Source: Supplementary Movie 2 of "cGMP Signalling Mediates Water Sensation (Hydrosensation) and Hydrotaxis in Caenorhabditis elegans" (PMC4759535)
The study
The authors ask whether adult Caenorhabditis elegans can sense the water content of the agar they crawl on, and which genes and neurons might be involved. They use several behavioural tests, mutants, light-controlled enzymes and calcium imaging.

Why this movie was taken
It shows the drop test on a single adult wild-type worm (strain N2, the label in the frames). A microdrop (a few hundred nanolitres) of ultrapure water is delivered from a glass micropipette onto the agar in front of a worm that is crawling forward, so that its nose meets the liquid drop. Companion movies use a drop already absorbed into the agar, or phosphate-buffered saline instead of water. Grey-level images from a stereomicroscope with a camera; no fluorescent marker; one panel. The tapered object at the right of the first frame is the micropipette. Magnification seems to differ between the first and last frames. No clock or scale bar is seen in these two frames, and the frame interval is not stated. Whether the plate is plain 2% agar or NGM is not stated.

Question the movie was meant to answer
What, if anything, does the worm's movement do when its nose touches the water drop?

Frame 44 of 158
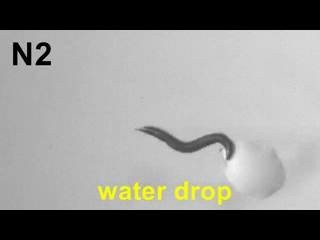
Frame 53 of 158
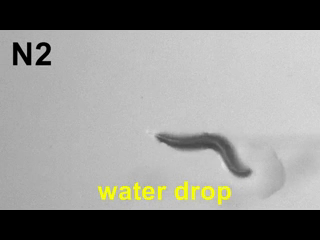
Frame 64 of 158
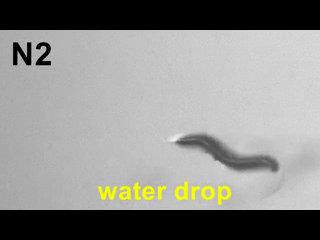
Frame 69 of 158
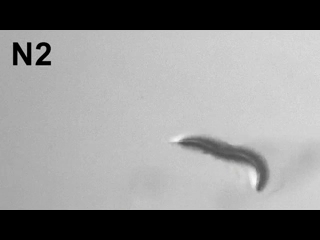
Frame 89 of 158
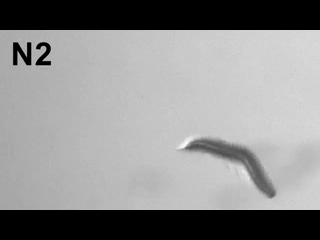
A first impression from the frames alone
Water coats head and tail almost together, and the reversal is delayed; tail wetting may hold the reversal back. Seen: between frames 40 and 49 the outline thickens along nearly the whole body and a bright meniscus appears at the tail, yet the wave turns headward only by about frame 87. From the notes, a worm meeting absorbed pure water, which does not coat it, reversed within about one head swing. Established: phasmid neurons in the tail (PHA/PHB) oppose reversals to repellents sensed at the head, and posterior touch neurons favour forward movement. Inference: wicking carries the head stimulus to the tail at once, so head and tail drives may cancel until one adapts. This would explain why the freer drop gave the slower reversal. Simple integration time or chance could give the same delay.

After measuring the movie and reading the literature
Water coats worm at once; reversal comes late
In the one worm filmed meeting a free water drop, a film ran along the body to the tail almost at once, yet the worm kept going forward for about one more body wave, stalled, and only then backed up; nothing filmed tests whether the wet tail caused the wait.

The test that the tail-brake idea needs, stop latency in many worms with and without phasmids or with a dry tail, is missing and cannot be run on these movies. What follows rests on one worm per condition.

A worm that crawls into a free drop becomes wet all over very quickly: 2 of 2 free-drop worms (water and PBS), 0 of 2 absorbed-drop worms. In the water movie the nose meets the drop at frames 39-42. In one new image (42 to 44) the dark outline grows 40%, against about 1% noise, and swells near the head, middle and tail together. A bright rim appears beyond the tail tip at 46-49. PBS gives the same jump, 628 to 858 px in one new image. This is capillary wicking, which dry-drop tests were designed to avoid.

The reversal is late in 1 of 1 free-water worm. It crawls on for about 36 frames and half a body length, at no less than its earlier speed until about frame 65, stalls from 77 with the head swinging, and backs up from 94. The paper reports only that worms back up on contact, and every drop-test panel opened plots the percentage responding, not latency.

Does the wet tail hold reversal back? The comparison is weaker than stated. The absorbed-water worm stopped almost at once and first clearly backed after 26 frames, which does favour a wet-drop delay. But it had sat nearly still, then paused again, and reversed without interruption only about 53 frames after reaching the drawn circle, the same count as the free-drop worm. The absorbed-PBS worm also slowed sharply at the circle, by eye, so an early stop there need not reflect water sensing. Frame interval is unknown, the worms crawl at different rates, and the circle is the authors' estimate.

Other causes fit as well. Calcium in ASJ and ASK takes seconds to peak after water, although the authors call the rise rapid. The nose nears the far rim of the drop just as slowing starts. A free drop alters traction. The PBS worm shows that coating alone need not stop crawling, but without an aversive head signal it cannot test cancellation. Nor do osm-6 mutants, whose head sensors fail too.

Opposed head and tail inputs are established for other stimuli: repellents and high osmolarity at AVA. No paper opened shows phasmids responding to hypo-osmotic water. Verdict: the observation is seen and its physical part is known; the tail-brake cause is untested and would be a modest extension.

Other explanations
1. Tail wetting holds back reversal through PHA/PHB (first reader), about 12%. For: film reaches the tail region well before the stop; head-tail antagonism is reported for repellents and for high osmolarity at AVA. Against: no paper opened shows a phasmid response to hypo-osmotic water; the tail stays wet through the reversal, so adaptation must be added. PBS coating without a stop (1 worm) cannot test cancellation, since PBS gives little head drive. osm-6 mutants, which lack function in ciliated neurons generally, respond less to drops, not more (Supplementary Fig. 10b), but head sensors fail too, so this does not decide it.
2. Posterior touch drive from the film, about 5%. For: speed rose after contact, 0.0133 to 0.019 L/frame. Against: a rise also followed PBS contact (0.0095 to 0.0151 at frames 142-154), and capillary pull or traction explains both.
3. Trigger at the far side of the drop or on its depletion, about 15%. For: nose is near the far rim at 63-66 and slowing begins at 65-77; ASI responds to water removal. Against: the PBS worm left the footprint without reversing; residual-drop measurement was inconclusive.
4. Artefact, about 3%: duplicated frames blur timing by 1-2 frames, not 36. Refraction exaggerates thickness, but is itself the sign of a film.

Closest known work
Nearest for the confirmed part: PMC5584987 (opened). Dry drops are used because they prevent 'wicking along the animal' that might stimulate the sensors at the other end. Same: wicking between head and tail. Differs: Streptomyces products and SDS, not water.
Nearest for the mechanism: PMC11036369 (opened), which summarises that AVA is excited by ASH and inhibited by PHA/PHB at high osmolarity (Gat et al. 2023, not opened), and stimulates head and tail together. Differs: hyperosmotic stimulus, no reversal delay in a drop in the passages read.
PMC5307315 (opened): cites Hilliard et al. 2002 (not opened) for amphid-phasmid antagonism; PHA/PHB sense harmful chemicals, hyperosmotic solution and touch. Differs: no pure-water drop in the passages read.
PMC12693514 (opened): separates a wet drop that animals enter from an absorbed dry drop, 4-s score. Differs: copper, quinine, SDS.
PMC4759535 (source, opened).
Left as new: only the untested possibility that hypo-osmotic water at the tail lengthens stop latency, and the timing of one worm.

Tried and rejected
Frozen caption frames as the cause of the dry-drop stall: unique-frame differences at 139-165 stay 0.9-1.9, similar to moving stretches, so no freeze seen, though compression noise contributes. Residual-drop contrast to date depletion: wanders 9-14 with no clear end, not used. Intensity along the tail axis: a few bright values (207-209 v 189-196 background) at 49 and 53, too noisy alone. Segmentation in the absorbed-PBS movie was unreliable (area 192-525 px), so only eye inspection is used there. My first reading that wet and dry delays are equal holds only for uninterrupted backing in raw frames; stop and first backing differ.

